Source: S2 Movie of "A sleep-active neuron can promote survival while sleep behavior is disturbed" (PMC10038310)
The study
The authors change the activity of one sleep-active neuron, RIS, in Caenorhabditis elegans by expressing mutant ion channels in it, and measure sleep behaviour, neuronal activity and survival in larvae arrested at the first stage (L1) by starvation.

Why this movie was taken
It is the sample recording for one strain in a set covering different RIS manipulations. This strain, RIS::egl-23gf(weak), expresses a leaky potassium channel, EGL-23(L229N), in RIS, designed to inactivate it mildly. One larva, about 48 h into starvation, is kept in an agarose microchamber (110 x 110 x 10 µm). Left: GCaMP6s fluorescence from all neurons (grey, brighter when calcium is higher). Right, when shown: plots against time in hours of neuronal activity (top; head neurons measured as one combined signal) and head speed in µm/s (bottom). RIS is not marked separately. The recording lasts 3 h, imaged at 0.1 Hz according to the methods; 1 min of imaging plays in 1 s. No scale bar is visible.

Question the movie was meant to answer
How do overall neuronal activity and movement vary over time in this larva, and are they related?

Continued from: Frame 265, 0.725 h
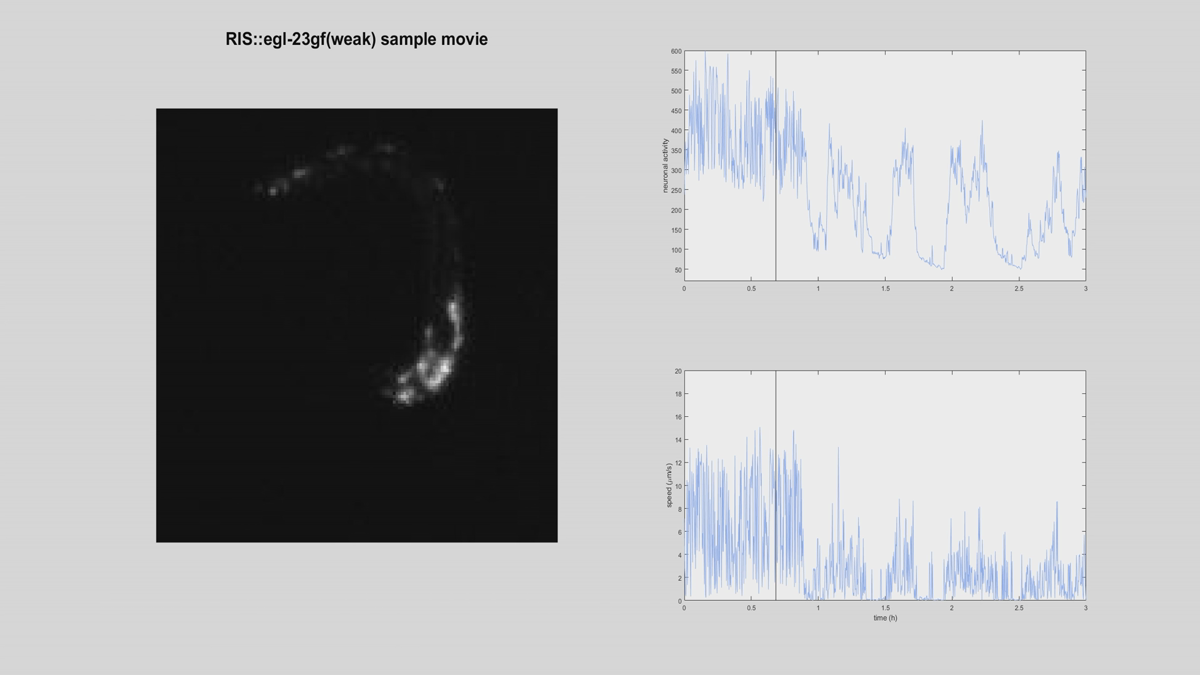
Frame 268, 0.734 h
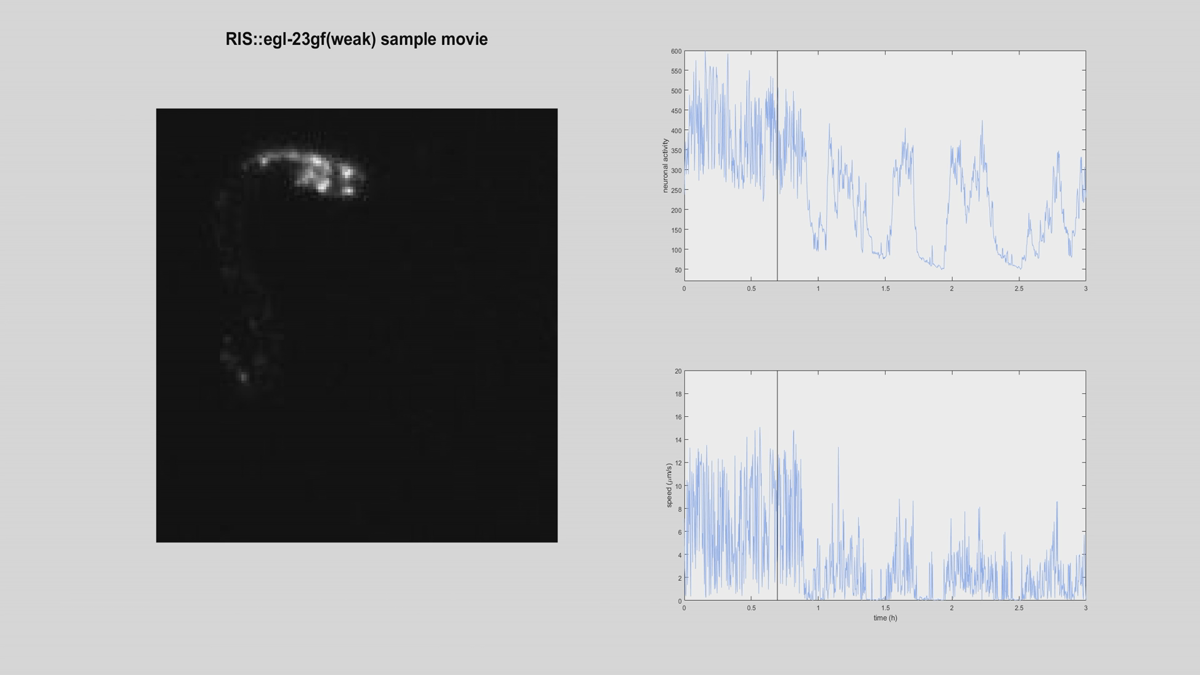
The larva is awake and completes most of a fast forward lap of its chamber. In about half a minute its head rounds a corner, climbs the adjacent wall and turns along the next, while its tail follows the same circuit, so active forward crawling explains the displacement better than drift or reversal. The retrovesicular chain stays on the outer side throughout, consistent with a dorsal bend and an unchanged flank. The rear bends slightly the other way, suggesting that body waves continue as the walls guide the head.

At this pace a full lap takes well under a minute, so a head found twice in one place during wakefulness may simply have gone round.

Head GCaMP6s dims partway and is bright again at the end, all during apparent forward travel, further weakening a simple link between crawling forward and low calcium. Pooled activity at the cursor, near 0.69 h, remains in the waking range, with no sign of global silencing.

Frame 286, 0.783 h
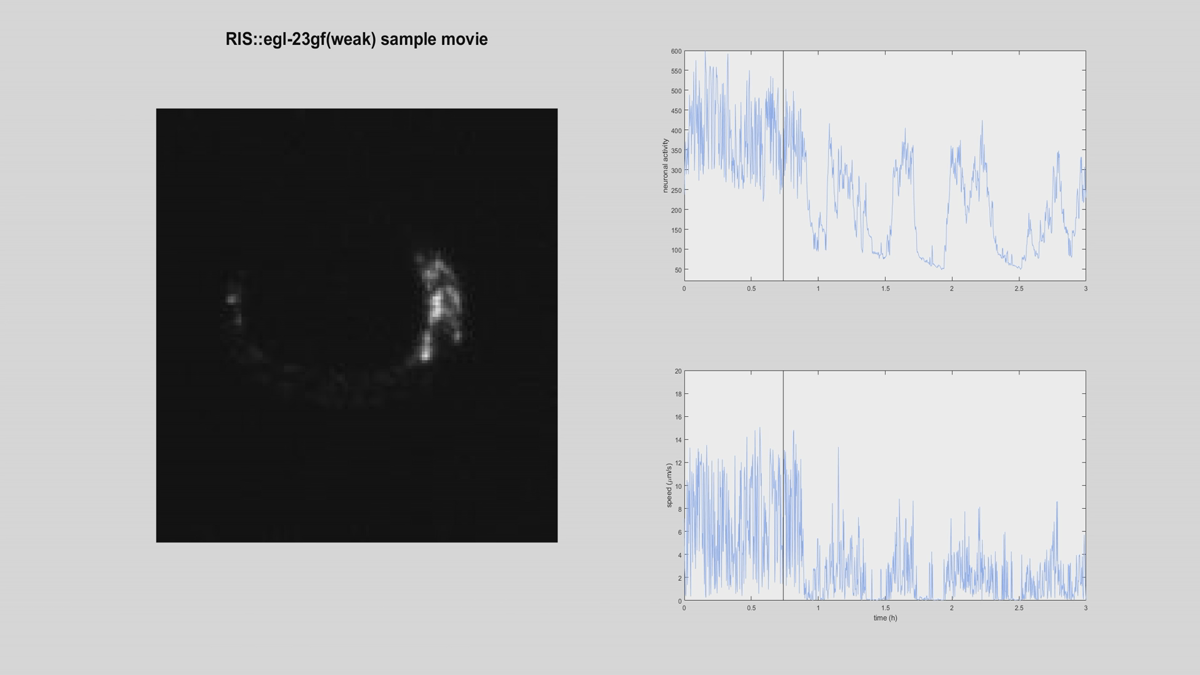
The larva is awake and patrolling the chamber wall, and about halfway through these three minutes it reverses the direction of its circuit. Its head first rounds successive corners with the body following. It then faces the opposite way with head and tail nearly exchanged along the same wall, and soon heads up the far side. A reversal alone would not swap the ends, so the larva must have turned around, perhaps through a tight fold like the earlier hairpins, although the turn itself was not sampled. In other work, reversal command neurons and ventral-turn head motor neurons produce such reorientations.

The retrovesicular chain lies on the outer side before the switch and the inner side after it. This strengthens the view that the larva stays on one flank while the wall imposes dorsal or ventral curvature.

Its head occupies almost the same place at two moments half a minute apart, a pause or a return, yet stays bright. Pooled activity at the cursor, near 0.74 h, remains in the waking range.

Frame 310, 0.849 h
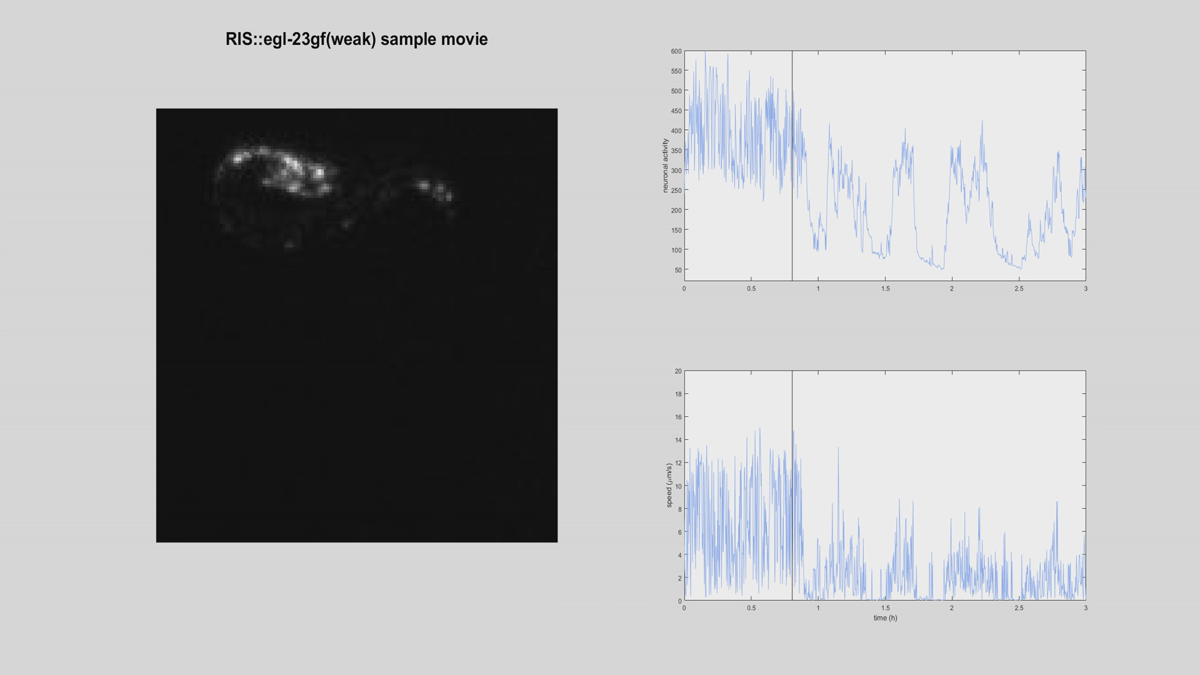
The larva is awake, and it now changes course repeatedly instead of patrolling steadily. Its head first rounds a corner with the chain on the inner side. It then curls back on itself along the next wall, and 40 s later it heads the opposite way with its tail near the curl. This time the turn itself is caught. The retrovesicular chain lies on the outside of the fold, so the turn is probably dorsal. Two similar dorsal curls follow at almost the same corner, 80 s apart, with a differently oriented fold between them, so this was movement and not a sustained pause.

I leaned too heavily on ventral-turn neurons for the earlier switch, since dorsal head and body motor output can evidently reorient this animal too. The corner may help force the bends.

Head and tail neurons stay bright in every posture. At the cursor, near 0.81 h, pooled calcium remains in its waking range and speed still peaks near its maximum, minutes before the collapse. The network therefore seems not to wind down ahead of quiescence, though RIS's own activity remains unseen.

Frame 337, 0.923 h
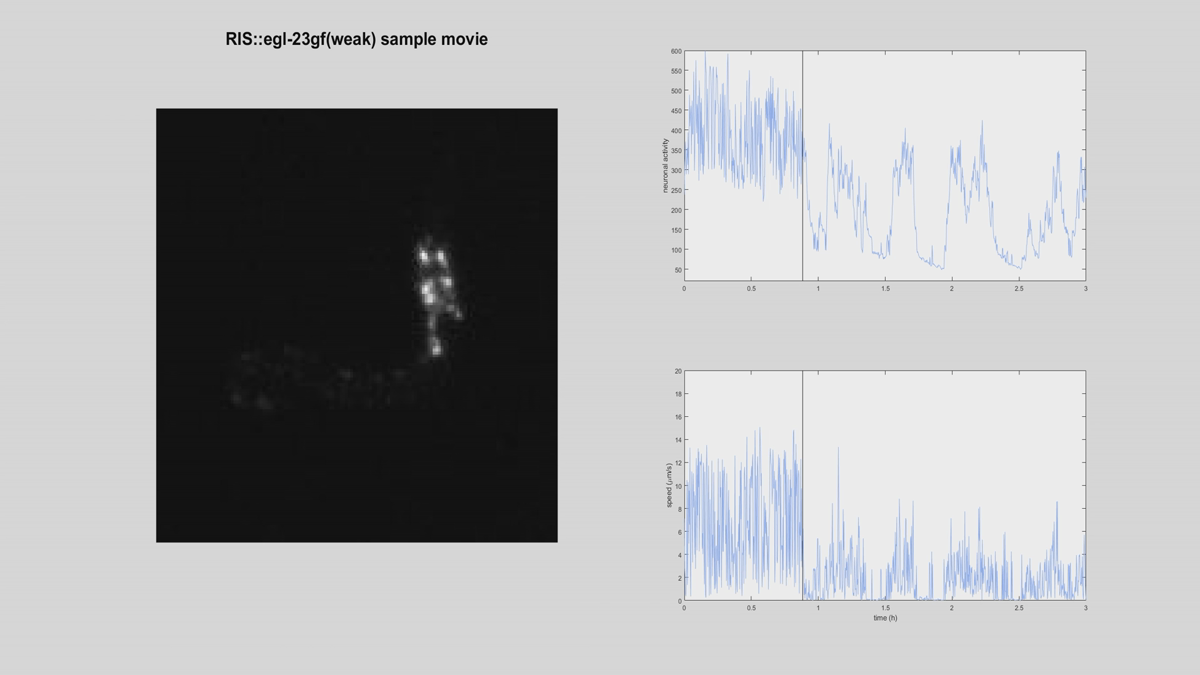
The larva is still awake but has reached the edge of its first long quiescent bout. It uncurls and works along the walls, and one posture recurs almost unchanged 40 s later with a tight ventral hairpin in between, so this is fast movement and not a pause. It then makes a full forward lap: its head climbs one wall, passes the opposite corner and is back at the corner below within about 40 s. By the end, head and tail have exchanged sides and the tail is still looped, so it has just turned around. The retrovesicular chain moves from the outer to the inner side of the bend, consistent with an unchanged flank.

Head neurons are strikingly bright now, yet at the cursor, near 0.89 h, speed is about to collapse. The trace suggests the head slows within a minute or so, whereas pooled calcium takes several minutes to reach its trough. That order fits lost movement feedback lowering activity, but also residual RIS output quickly stopping movement while GCaMP6s and the wider network decline more slowly. The switch stays abrupt at this resolution.

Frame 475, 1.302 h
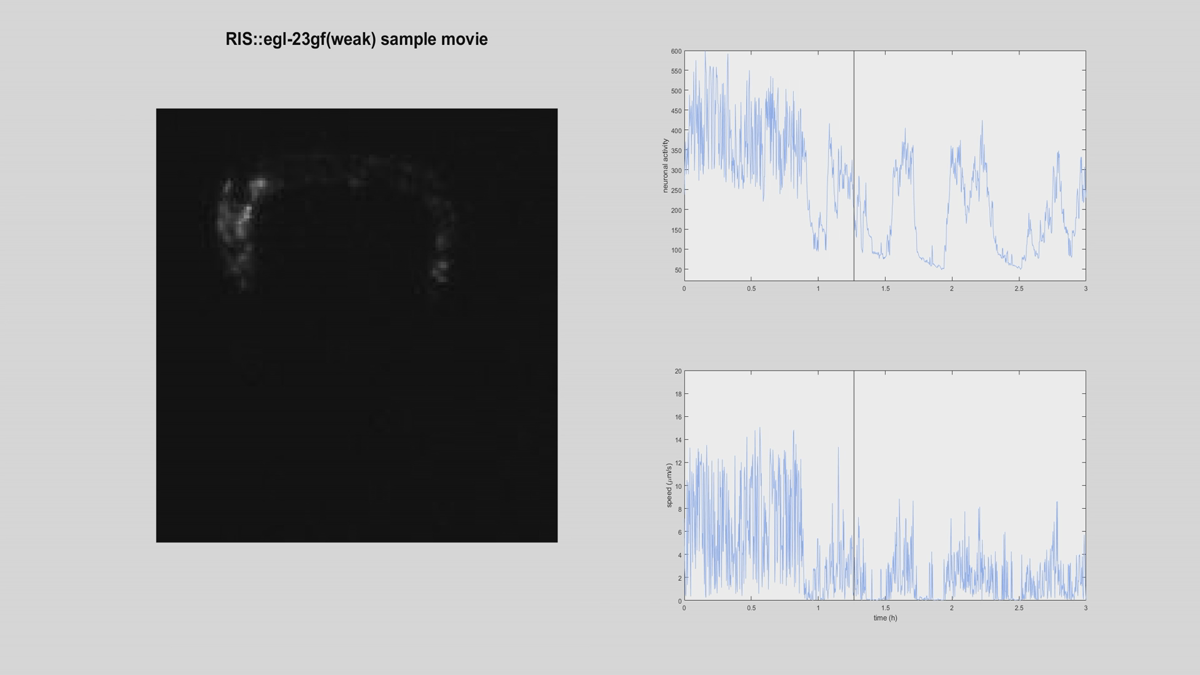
The larva goes through its first quiescent bout and wakes from it, but neither state is complete. Its head comes to rest in a curl while still bright, then slides forward into a fold beside the body as its neurons dim and pooled calcium falls toward 100. It holds that fold for about eight minutes, broken near 1.0 h by a lunge: the head pushes farther along the body and draws back, matching a burst to about 5 µm/s in the trace. Movement while calcium is still low weakens lost movement feedback as the sole cause of the silence.

Head neurons then brighten as the fold opens into an S-shaped body, and the larva crosses the chamber, loops and turns repeatedly, with one spike near 13 µm/s. Recovery is only partial: calcium peaks near 400, and speed otherwise mostly stays below earlier levels. Bleaching could lower the former but not the latter, so arousal probably remains reduced. Interrupted quiescence would fit weakened RIS, but also normal sleep-wake cycling.

At the cursor, near 1.27 h, head GCaMP6s is dimmer and the trace is falling steeply, though it later rebounds before the next long trough.

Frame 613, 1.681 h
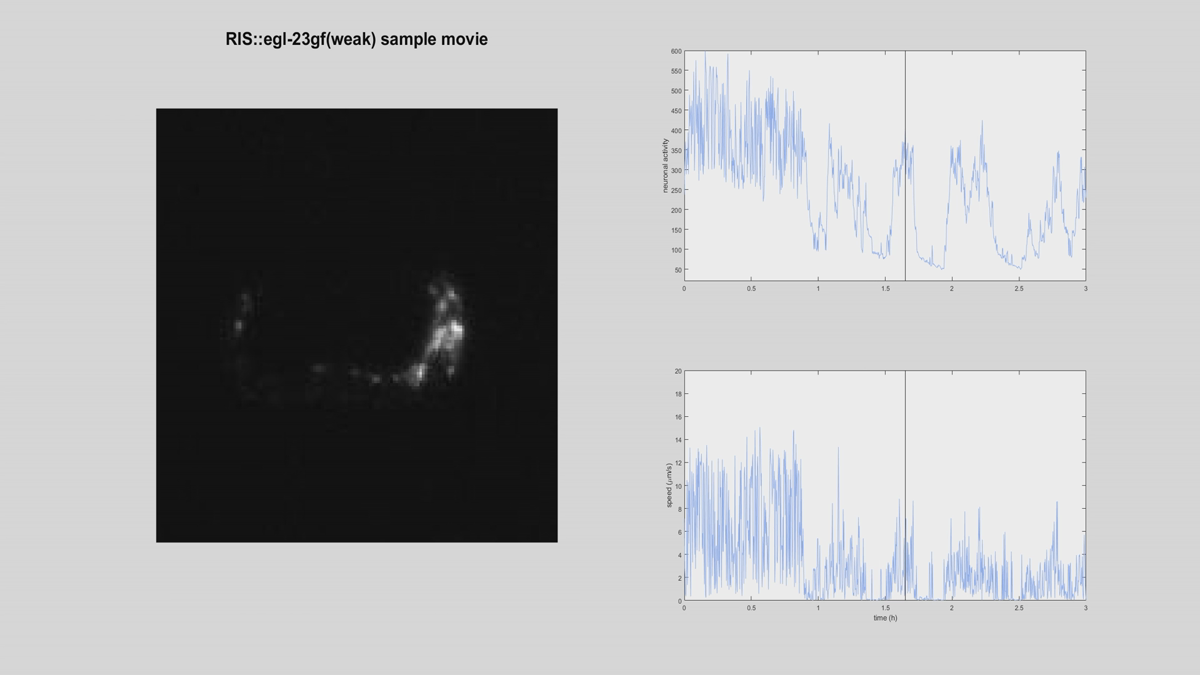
The larva makes one more forward lap, backs into a deeper quiescent bout, stays still, then wakes by backing again. Calcium rebounds briefly during the lap. Its head then pauses and swings at a corner, and tail-first travel draws it back along the wall. It then holds one posture for about ten minutes, from roughly 1.36 to 1.53 h. Head, cord and tail GCaMP6s are all dim, and pooled calcium sits near 75-100 with speed mostly zero. This is coordinated network silence, and such complete stillness shows that weakened RIS does not fragment every bout. Residual RIS signalling could sustain it, but RIS itself remains unseen.

On waking, the head neurons brighten within a couple of minutes while the body slides tail-first around the next corner. Locomotion then becomes mixed: the larva pushes forward, folds over itself, emerges the same way round and backs and advances along the wall. By the end, at the cursor near 1.65 h, pooled calcium is around 350, speed has peaked near 9 µm/s, and cells in the anterior cord and tail stand out. Reversal interneurons and DA motor neurons, which drive backward movement in other work, probably contribute at first. Calcium recovers nearly to the previous waking peak, so bleaching cannot explain the trough.

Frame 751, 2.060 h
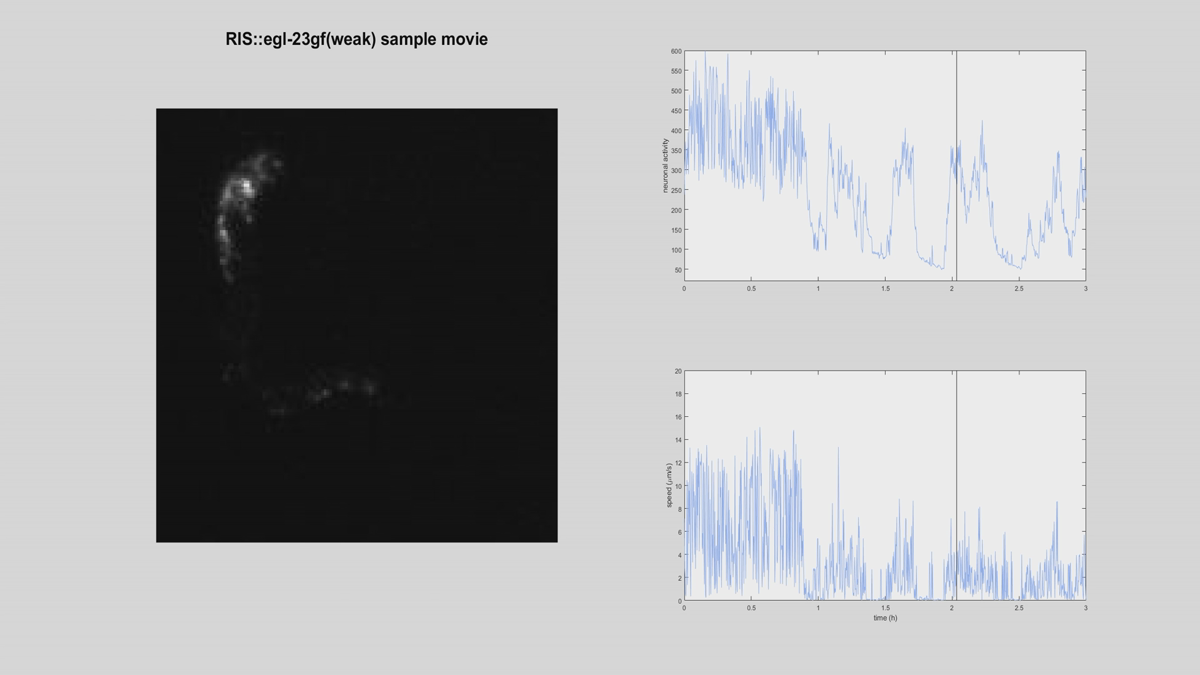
The larva turns around, enters its deepest quiescent bout so far, then wakes and crawls forward. It first switches its direction of circling and spends a few minutes with its head bright, advancing and withdrawing at one corner; the retrovesicular chain has moved from the inner to the outer side of the bend, as expected if it stayed on one flank. It then rushes forward around the walls and stops within about half a minute, its calcium collapsing almost together with the movement.

It keeps nearly the same posture for about 13 min, with only slight forward creeps, one of them near 1.85 h. Head, cord and tail neurons dim together in this posture, and pooled calcium falls steeply, then slowly to about 50. Reorientation therefore cannot explain the silencing, which residual RIS output probably helps maintain. One spot at the rear of the head stays relatively bright, but I can't identify it as RIS.

On waking, calcium returns to about 350 within minutes as the head advances along the walls. The previous bout ended in backward travel, so arousal probably doesn't depend on one locomotor programme. Speed recovers less fully than calcium, again suggesting reduced drive.

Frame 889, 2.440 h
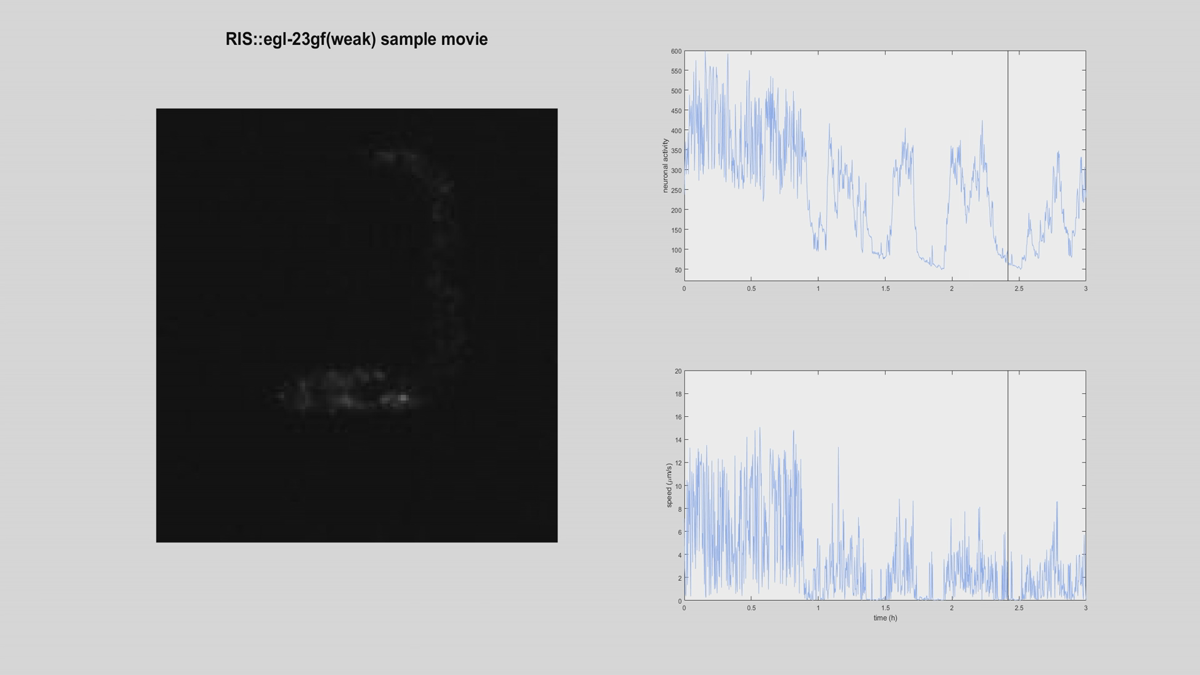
The larva stays awake for roughly another quarter hour, then its nervous system enters a fourth coordinated silence. The waking spell is uneven: near 2.1 h pooled calcium dips below 200 while the larva keeps moving along the walls, then recovers. It loops its body into a figure-eight for about three minutes, then laps and extends along a wall with its head neurons bright as pooled calcium peaks near 425.

Its head next folds back beside its body and mostly stays there for three to four minutes, already dimming, and then unfolds into almost the posture it held about 14 minutes before. In that matching posture, head GCaMP6s is now far dimmer, so orientation cannot explain the fall.

Calcium has lost about half its peak while the larva is still shifting in the fold, and its last real displacement, the unfolding and a short creep, ends near 2.33 h. This differs from the first bout, where the head stopped while calcium was still high. Complete stillness is thus not needed to start the fall, though slowing could still contribute; an internal brake, possibly residual RIS output, fits. The trace's spikes to about 6 µm/s near 2.4 h are not matched by any displacement of the head, so they are probably tracking error and not movement during silence.

By the cursor, near 2.42 h, calcium is about 65 and the larva is nearly still. A few cells at the rear of the head stay relatively bright, but RIS remains unidentified.

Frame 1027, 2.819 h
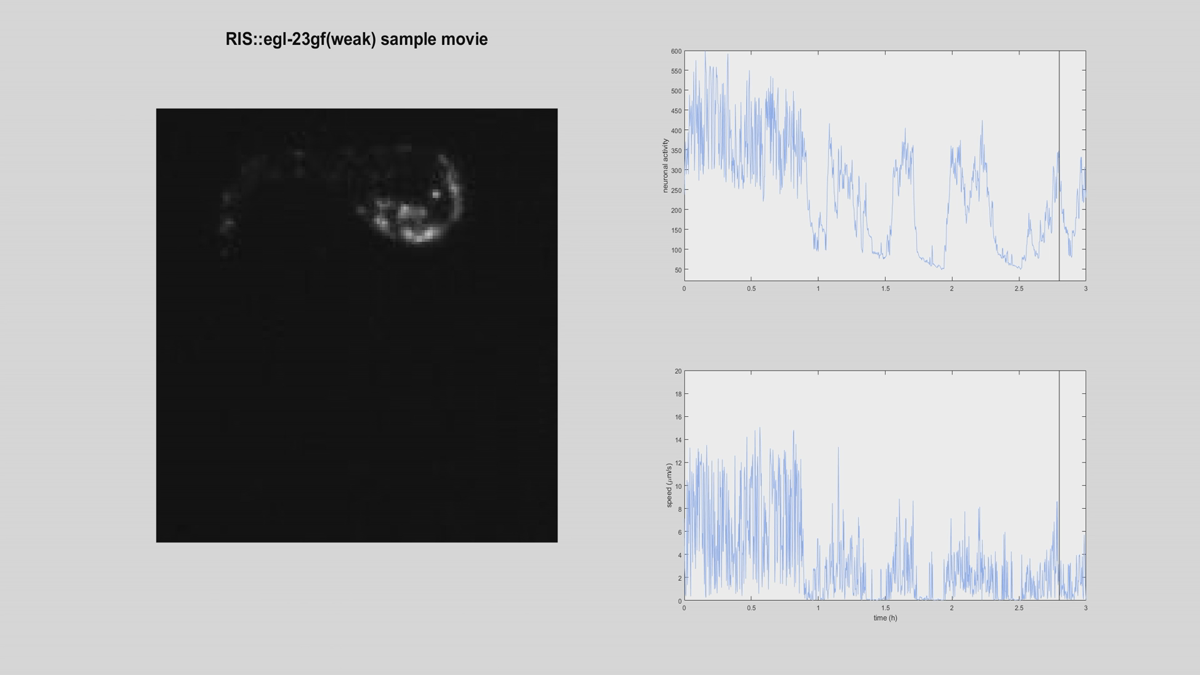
The larva stays quiescent for several more minutes, then wakes in stages. It holds one posture with head neurons dim and calcium near 50, creeping slightly forward toward the end. Near 2.56 h its head rounds the corner and climbs the wall just as pooled calcium makes a partial rise to about 190, so this first rousing involves movement and network together. It does not last: calcium falls back to 80-110 and the head only sways on the wall for about five minutes.

Activity and movement then build together unevenly. The head shuttles up and down the same wall at 2-4 µm/s with calcium mostly about 100-220, below its usual waking range, so locomotor circuits can run while most head neurons remain fairly quiet. A brake lifting gradually, possibly residual RIS output, would fit, and movement feedback may help raise activity. In matching positions on this wall head and anterior cord cells become clearly brighter, so orientation doesn't explain the recovery.

The larva finally breaks away and makes fast forward laps before curling its head, the retrovesicular chain on the outer side, probably a dorsal bend. By the cursor, near 2.80 h, calcium has peaked near 350 and speed has just peaked near 8.6 µm/s, so strong arousal arrives last.

